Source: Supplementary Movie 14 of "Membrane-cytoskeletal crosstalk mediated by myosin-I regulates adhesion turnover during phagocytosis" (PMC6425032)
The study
The authors use mouse bone marrow-derived macrophages lacking two membrane- and actin-binding motors, myosin 1e and myosin 1f (double knockout), to test what these motors do when macrophages engulf antibody-coated targets.

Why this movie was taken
It shows the image analysis of one live double-knockout macrophage, with no wild-type cell alongside. The cell spreads on IgG-coated glass ("frustrated phagocytosis", a flat stand-in for engulfing a particle) and forms a circular actin wave on its underside. Grey/white is EGFP-actin, probably imaged by TIRF. The wave's outer border was outlined by hand in each frame (apparently the red line); green marks protrusion and yellow retraction of that border between consecutive frames. The blue line is the inner limit of the band, about 4 µm wide, where actin intensity was measured. The red dot appears to be the centre used for measuring at each angle. Clock in minutes:seconds, 00:00 to 07:25, about 5 s per frame. Scale bar length is not stated for the movie (5 µm in the matching figure; the band width suggests nearer 10 µm).

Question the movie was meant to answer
How does the wave border move over time, and is its local speed related to the actin intensity beside it?

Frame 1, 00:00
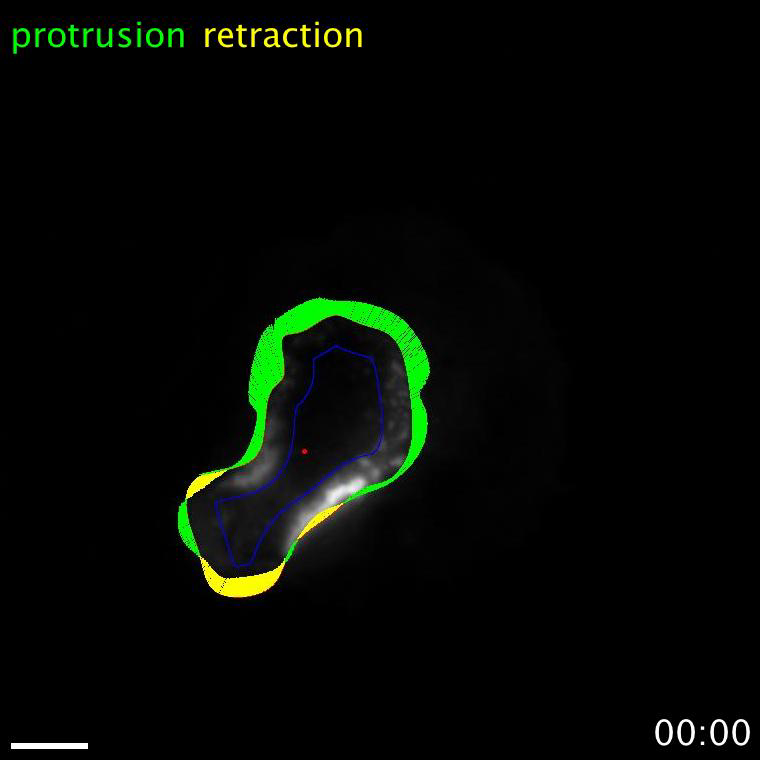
This macrophage is trying to engulf a surface it can never enclose. On IgG-coated glass its Fc receptors bind antibody and, as known from other work, signal through Syk, PI3-kinase and Rho-family GTPases to drive Arp2/3-dependent branched actin assembly, which normally pushes a phagocytic cup around a particle. Here that machinery organises as a closed actin wave on the underside of the cell. Such waves travel by assembling actin at the front while filaments disassemble behind. Myosin 1e and 1f, which normally tether membrane to actin, are both missing, so the analysis asks how this wave's border moves and whether actin density beside it predicts local speed.

At the start the wave is an elongated, pinched loop with uneven actin. EGFP-actin is concentrated on the two flanks of the narrow waist, most densely on one, and is sparse inside the loop. The broad end is advancing along nearly its whole arc, although its actin is dim, while the narrow end mostly retracts and the border beside the densest actin barely moves or slips back. Dense actin therefore does not mark the fastest border here, perhaps because it is stalled or under tension, but one interval cannot establish a relationship. Small actin puncta along the broad end's flank could be podosome-like adhesions. Without a wild-type cell, none of this can yet be assigned to myosin loss.

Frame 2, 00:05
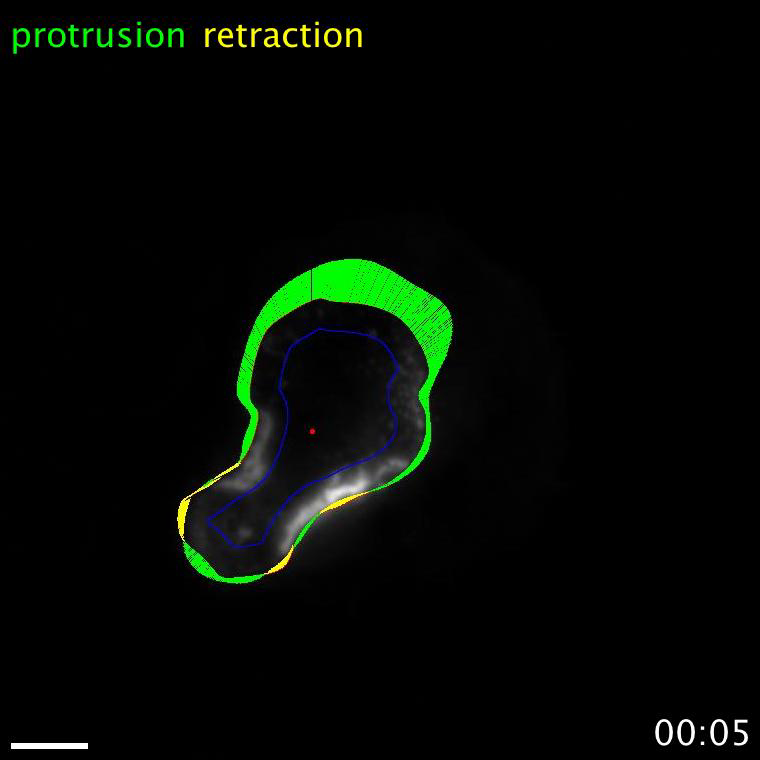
The wave is becoming a one-sided expansion, with the broad end carrying nearly all the travel. Its border has moved into the area marked for protrusion in the previous frame, so each overlay evidently shows the coming 5 s step. The next marked step is larger, up to roughly 5–6 µm judged against the 4 µm band, or just over 1 µm/s. The faint cell footprint already reaches several micrometres beyond this border, so the wave is travelling beneath a spread cell rather than pushing the cell's edge. Actin rings in other macrophages on IgG expand at about 2.4 µm/min (PMC12111861), far more slowly, so this wave may be triggering new assembly ahead of itself. Hand tracing through such dim actin could also exaggerate the step.

Both waist flanks keep their dense EGFP-actin, now extending further toward the broad end, while their borders shift little. This again separates density from speed, perhaps because filaments accumulate where the wave stalls. The narrow end switches from clear retraction to small, mixed movements. Along the broad flank, the puncta look dimmer and lie farther out, following the border. Fixed podosomes would not do that in 5 s, so short-lived actin patches now seem likelier.

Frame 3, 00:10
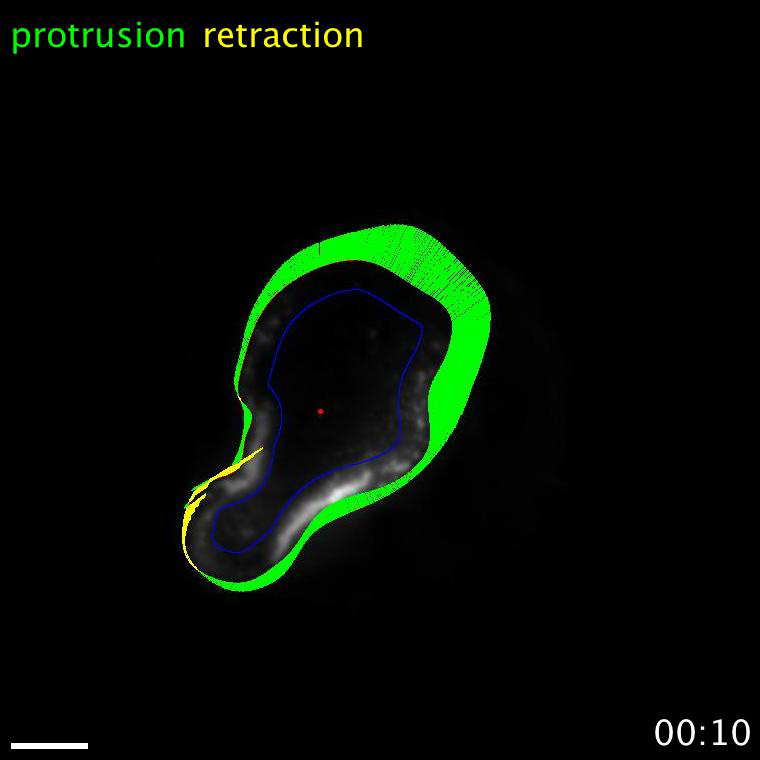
The wave keeps expanding one-sidedly, but its fastest sector is turning from the broad end's tip toward one shoulder and the flank below it. The border has filled the area marked at 00:05, and the next step is the largest so far, about 6–7 µm at the shoulder and 5 µm on the flank, well over 1 µm/s. It will push out the shallow indentation on that flank, perhaps as assembly spreads sideways along the wave from the active shoulder.

EGFP-actin is almost absent at the tip and at this fastest shoulder, whereas the flank below still holds moderate, punctate actin, about as bright as 5 s earlier, and advances nearly as far. Speed is therefore greatest where actin is sparsest without being strictly inverse to it. The densest waist flank, which had barely moved, is now marked to protrude by about 1–2 µm, weakening my suggestion that dense actin marks a lasting stall. New puncta also dot the opposite side of the broad end, consistent with short-lived patches assembling behind the recently advanced border. The narrow end still changes little; the thin retraction streak crossing the waist is probably an angular-measurement artefact.

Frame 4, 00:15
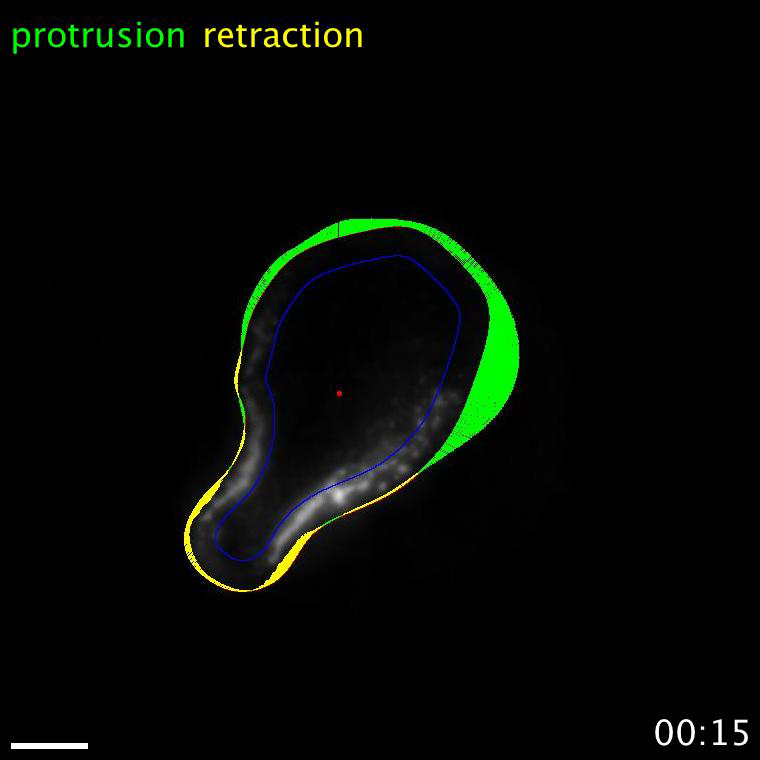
The wave's fast sector keeps travelling around the loop, from the broad end's shoulder down the adjoining flank. The previous indentation has been pushed out, and the next step there is again about 4–5 µm, while the tip slows to roughly 1–2 µm. This fits assembly activity spreading sideways along the wave. It also fits the space available: the tip now lies within about 2–3 µm of the faint cell footprint's outer edge, while the fast flank still has roughly 13 µm of cell ahead of it.

EGFP-actin has faded along the upper part of the flank that just advanced. Lower down, puncta lie well behind the new border, some beyond the inner measuring limit, so the border is outrunning its dense actin. Low intensity may therefore partly follow fast advance, as filaments disassemble or assembly lags, rather than cause it.

Part of the dense waist band has broken into puncta and haze reaching inward. Its outward movement was brief: its border now barely moves or retracts slightly, which partly revives the stall idea. The narrow end resumes retraction of up to about 1–2 µm, so the loop is becoming more lopsided.

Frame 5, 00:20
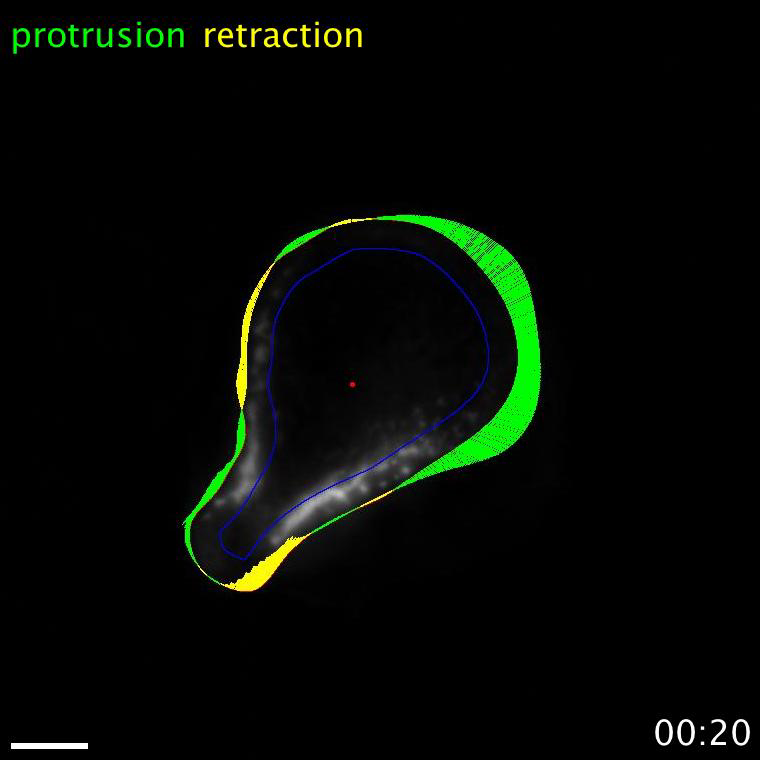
The wave's fast sector is broadening rather than simply circling, which corrects my earlier picture of steady travel down the flank. The shoulder has sped up again to about 4 µm per step, and the lower flank also advances about 3–4 µm. Between them, the stretch that just made the largest jump slows to about 3 µm. Assembly activity may be spreading both ways, but the wave is also filling the cell that is left: the tip and the adjoining far side now lie only 1–2 µm from the edge of the footprint, and the shoulder is about to reach it.

EGFP-actin is almost undetectable beside most of this fast border. The puncta nearest it have faded, and those remaining lie farther down toward the waist, which supports fast advance leaving little dense actin behind it. The dense waist band has regained continuity and its border still barely moves, so its break-up was brief.

Opposite the advance, the broad end's far side switches from protruding to retracting by up to about 1 µm, and the tip stalls, plausibly because neither has cell left to cover. The narrow end retracts about 2 µm on one side and edges outward on the other, so expansion is strongly one-sided.

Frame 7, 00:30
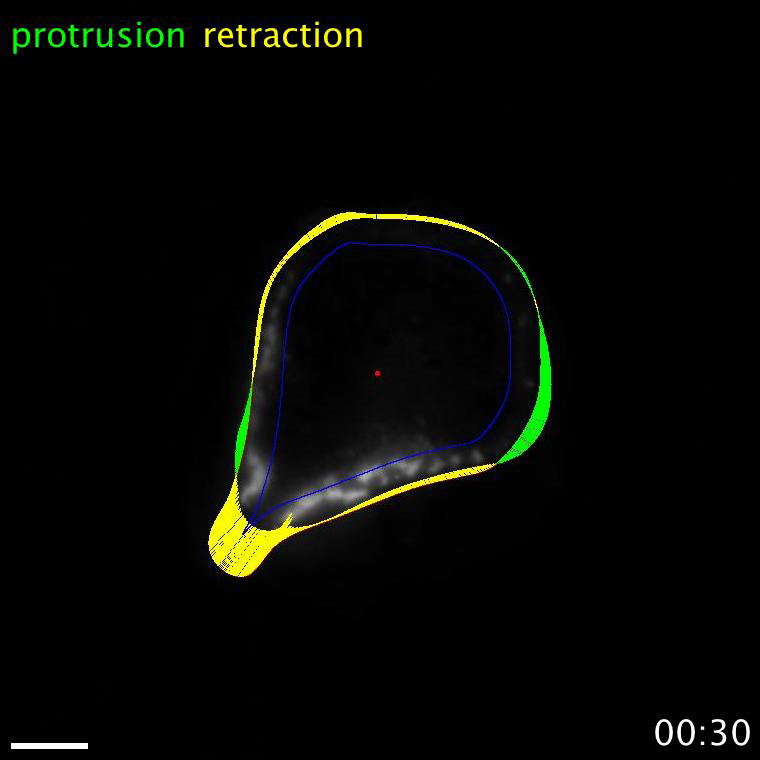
The wave's expansion almost stops for one step once it has filled the area marked at 00:20: only the lower flank gains about 1–2 µm, and then its lower corner restarts at about 2 µm. The shoulder and tip had by then reached the edge of the cell's footprint, while the lower flank still had several micrometres of cell ahead. The wave therefore probably halted where the cell ends, which explains the shared pause better than my idea of assembly spreading both ways. Room alone is not enough, because the dense waist flank has about 10 µm of free cell beyond it and does not advance. A few faint EGFP-actin puncta now lie in the newly gained territory, consistent with assembly lagging behind the border.

The narrow end is now collapsing: it retracts by about 3 µm, and the next marked step is about 7 µm, over 1 µm/s. Its own actin had faded over the preceding 15 s, so this is probably the wave dying out there rather than the membrane being hauled back, though tracing such a dim tip is uncertain. Dense actin persists on both sides of the waist, while the far side of the broad end and the lower flank slip back slightly. Dim actin thus accompanies both the fastest advance and the fastest retreat.

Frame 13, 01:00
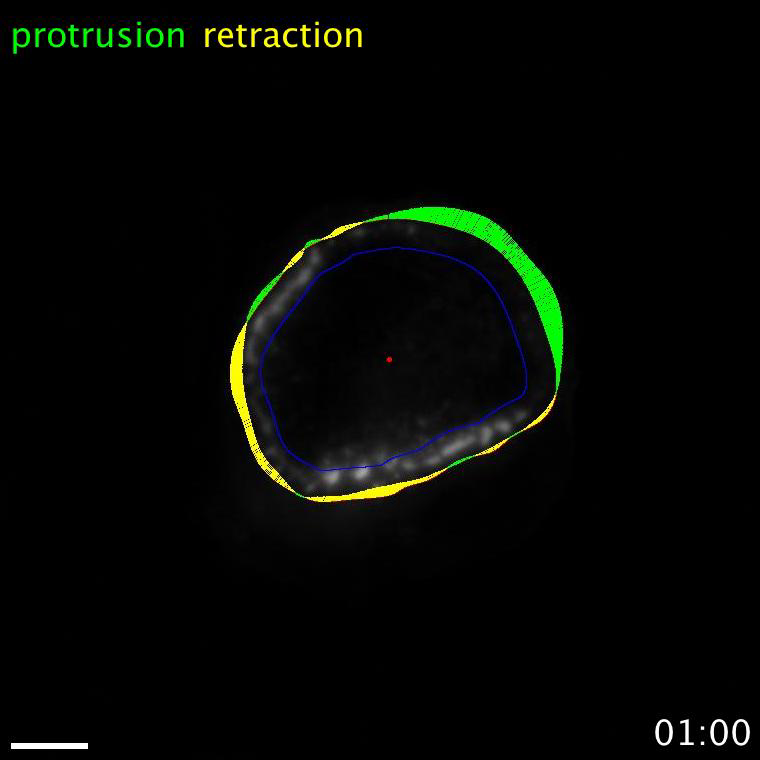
The wave has lost its narrow end and closed into a more compact, rounded ring, and its expansion has largely stalled. The narrow end collapsed within one 5 s step and did not reform. Faint EGFP-actin haze persists outside that border, so the wave probably died back while the cell remained beyond it, though out-of-focus actin could look similar.

The dense band along one former waist flank first edged outward. From about 00:45, its part nearest the lost end retreated by roughly 2–3 µm, and the band broke into dimmer puncta that shifted inward with the border. On the opposite flank, EGFP-actin strengthened while the border pushed out an indentation by up to about 2 µm. Dense actin can therefore advance, hold or retreat, which weakens my idea that it marks stalling.

The actin-poor shoulder pulsed forward, slipped back by about 2 µm, and now restarts with a step of about 3 µm, supporting intermittent expansion.

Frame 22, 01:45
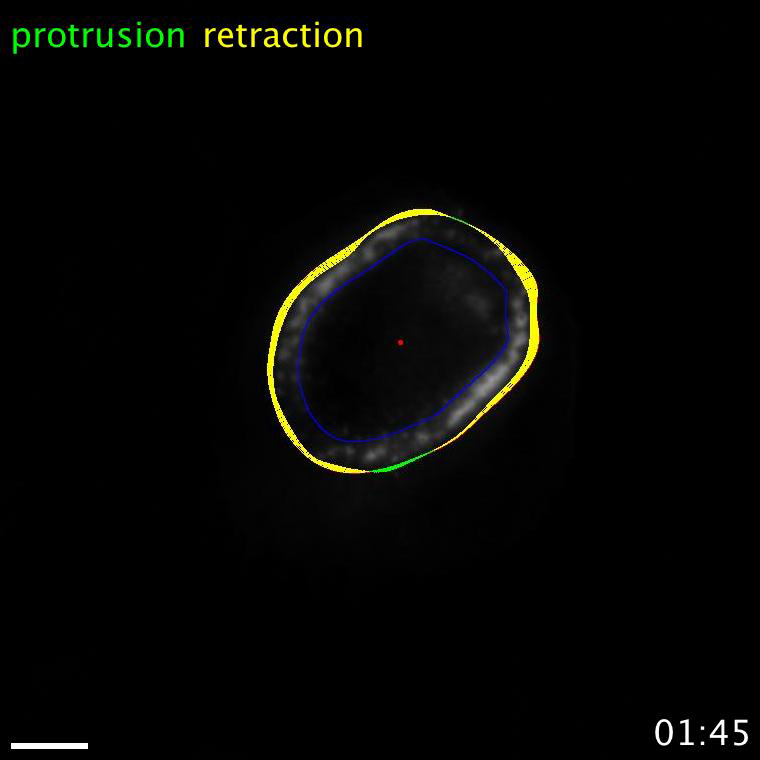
The wave has gone from stalling to shrinking. The shoulder's last step of about 3 µm was followed by small, reversible movements until 01:15, including a dent beside dense actin on one flank that was refilled one step later. From 01:20 most of the border began retreating, by about 2–4 µm on several sides by 01:45, and the next step is again almost entirely inward. At roughly 0.1–0.2 µm/s, this is much slower than the expansion jumps, so the ring may be tightening by gradual actin turnover or myosin-II contraction, which this movie cannot separate. The cell's footprint keeps its size, so the wave is withdrawing inside it.

Behind the shoulder that jumped, a patch of EGFP-actin haze appears inside the ring from 01:05, holds a small ring-shaped spot for one frame at 01:15, and then flickers with changing puncta. Actin can therefore reassemble, or come closer to the glass, in territory the border has left behind.

EGFP-actin puncta now line part of the once nearly empty broad-end flank, joining the bright band beside it. This supports low actin there being a consequence of rapid advance, with filaments accumulating or compacting once the border slows. Dense actin here accompanies slow retreat, not outward pushing.

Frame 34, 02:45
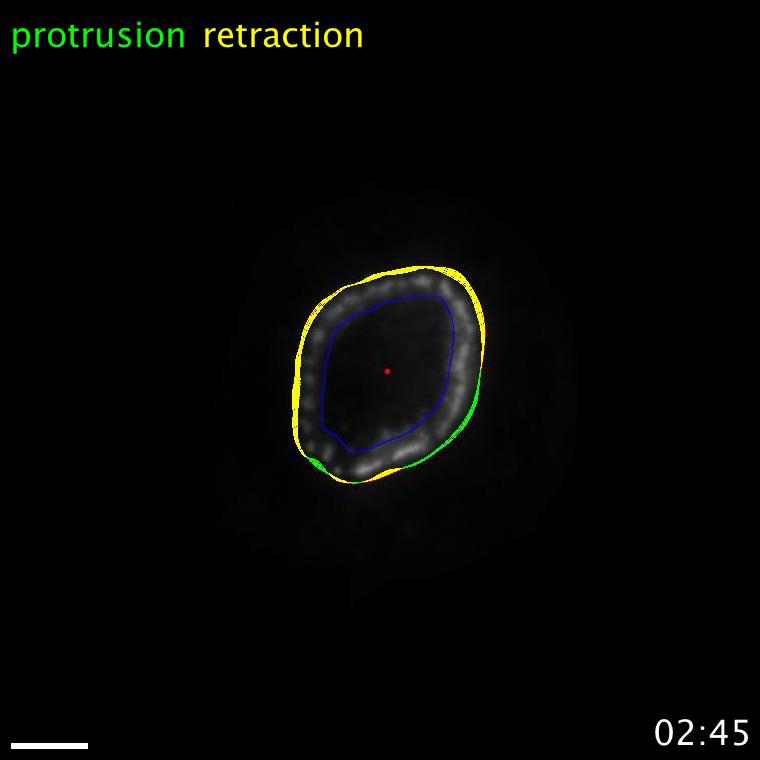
The ring keeps shrinking, enclosing almost 40% less area than a minute ago, but it is being drawn in unevenly. One end, with its adjoining flanks, has retreated by up to about 7 µm (roughly 0.1 µm/s), while the opposite side has kept nearly the same position. Uniform tightening is therefore too simple. Local adhesion or renewed assembly may be holding that side, while turnover or myosin-II contraction draws in the rest.

The dimmest corner of the held side advanced by about 1.5–2 µm at 02:05 and 02:25, then slipped back by about 2 µm at 02:35. These are only modest steps, and tracing is least certain there.

As the perimeter shortens by about a fifth, the EGFP-actin band becomes more continuous and its mean brightness rises by about a quarter, without the brightest stretch clearly intensifying. That is what would be expected if roughly the same amount of actin is packed into a shorter ring, though assembly in former gaps could contribute. The denser flank now mixes small advances and retreats. The faint cell footprint outside barely changes, supporting wave withdrawal beneath a cell that remains spread.

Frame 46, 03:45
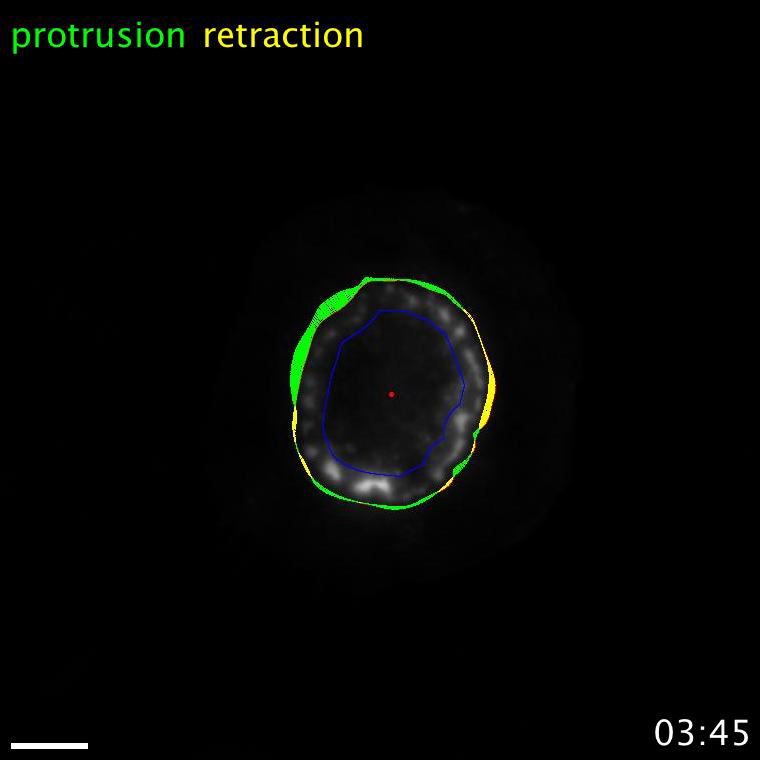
The wave has stopped shrinking and begun a slow re-expansion, so its decline was not a one-way collapse. The ring tightens and rounds up until roughly 03:05–03:25, with one side still retreating, then regains its earlier size or slightly more. Contraction or filament loss has therefore probably been overtaken by renewed assembly.

The clearest regrowth is on the side with the densest EGFP-actin. Separate puncta there strengthen into bright blocks that move outward with the border, about 3 µm from 03:15 to 03:45 (roughly 0.1 µm/s). This corrects my earlier link between dense actin and slow retreat: it can accompany slow, sustained outward travel, plausibly driven by branched actin assembly, although the brightening could also include filament clustering.

The dimmer opposite shoulder instead retreats by about 2 µm at 03:25 and is marked to advance similarly at 03:45. Sparse actin still accompanies larger, reversible steps, with the usual tracing uncertainty. The faint footprint barely changes, so the wave is moving beneath a spread cell.

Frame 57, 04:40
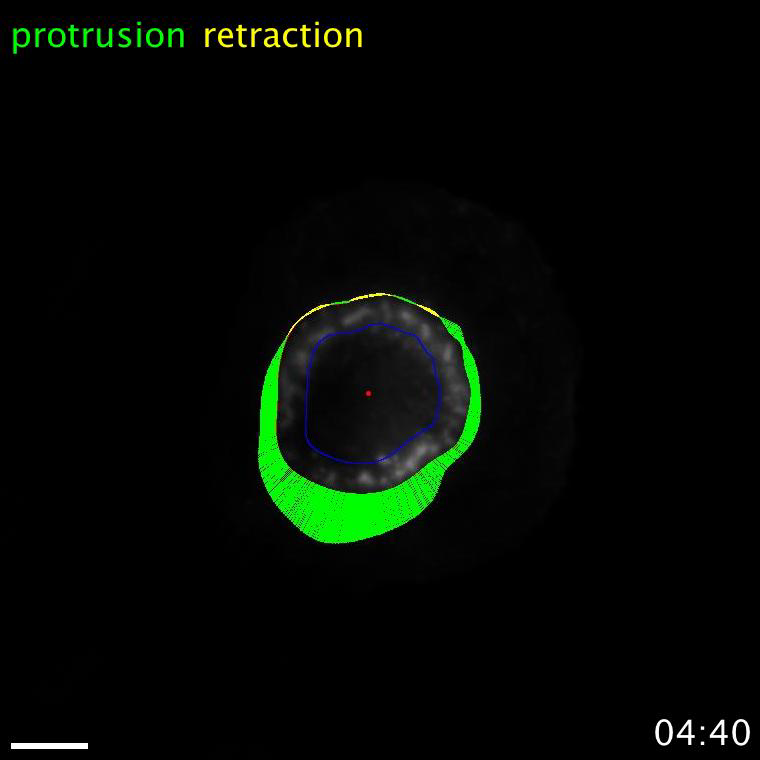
The wave's re-expansion fails within seconds, and the ring tightens again before a sudden one-sided outburst. From 03:55 the dense EGFP-actin blocks that had moved outward break into dimmer puncta and haze reaching inward, while their border slips back about 1 µm per step. Filaments there are probably disassembling or losing their hold on the border. My link between dense actin and sustained outward travel was therefore too strong.

Until about 04:30 small advances and retreats alternate around the border, with no sector leading, and by 04:35 the ring encloses roughly 23% less area than at 03:45. The outburst then begins in the 04:35 step, when one flank moves out by up to about 4 µm beside the ring's sparsest actin, at about a third of its mean. The coming step extends it to the neighbouring lower side by up to about 7 µm, over 1 µm/s, beside dimmer-than-average puncta, and tapers next to the densest patch, while the opposite side stays still. The cell's footprint extends about 8–15 µm beyond the ring, so the wave has ample room. This is too fast for simple filament elongation, so assembly may be igniting ahead of the ring, unless the tracing has switched to a new, dim front.

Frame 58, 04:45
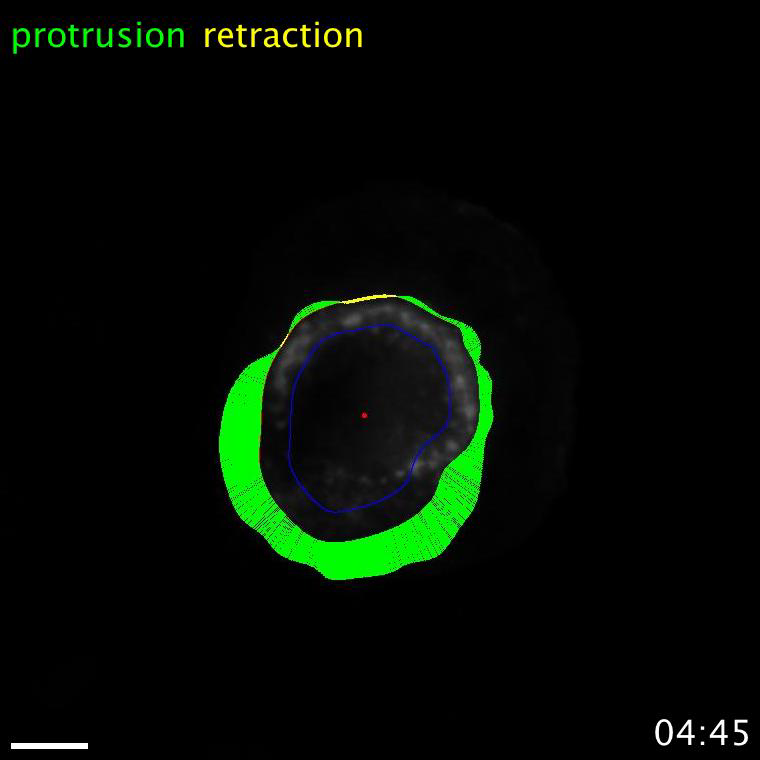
The wave is re-igniting as a broadening outburst, with its new front leaving the old actin behind. The border has filled the area marked at 04:40, yet the puncta that lay just inside it stay almost where they were, dimmer and now mostly beyond the inner measuring limit. The gained territory holds only faint EGFP-actin haze. Filaments in the old ring therefore did not carry the border outward. This favours new assembly ahead of them, probably too sparse or too young to look bright, although a tracing switch to a dim front remains possible.

The next step is again about 5 µm, now extending up one flank and around the notch beside the formerly densest patch. That patch has dimmed and fragmented just before its neighbouring border jumps, so local disassembly may accompany release or spreading of the wave. The opposite arc keeps its nearly continuous actin and moves only slightly, suggesting activity is spreading sideways from the original burst without yet engaging the whole ring.

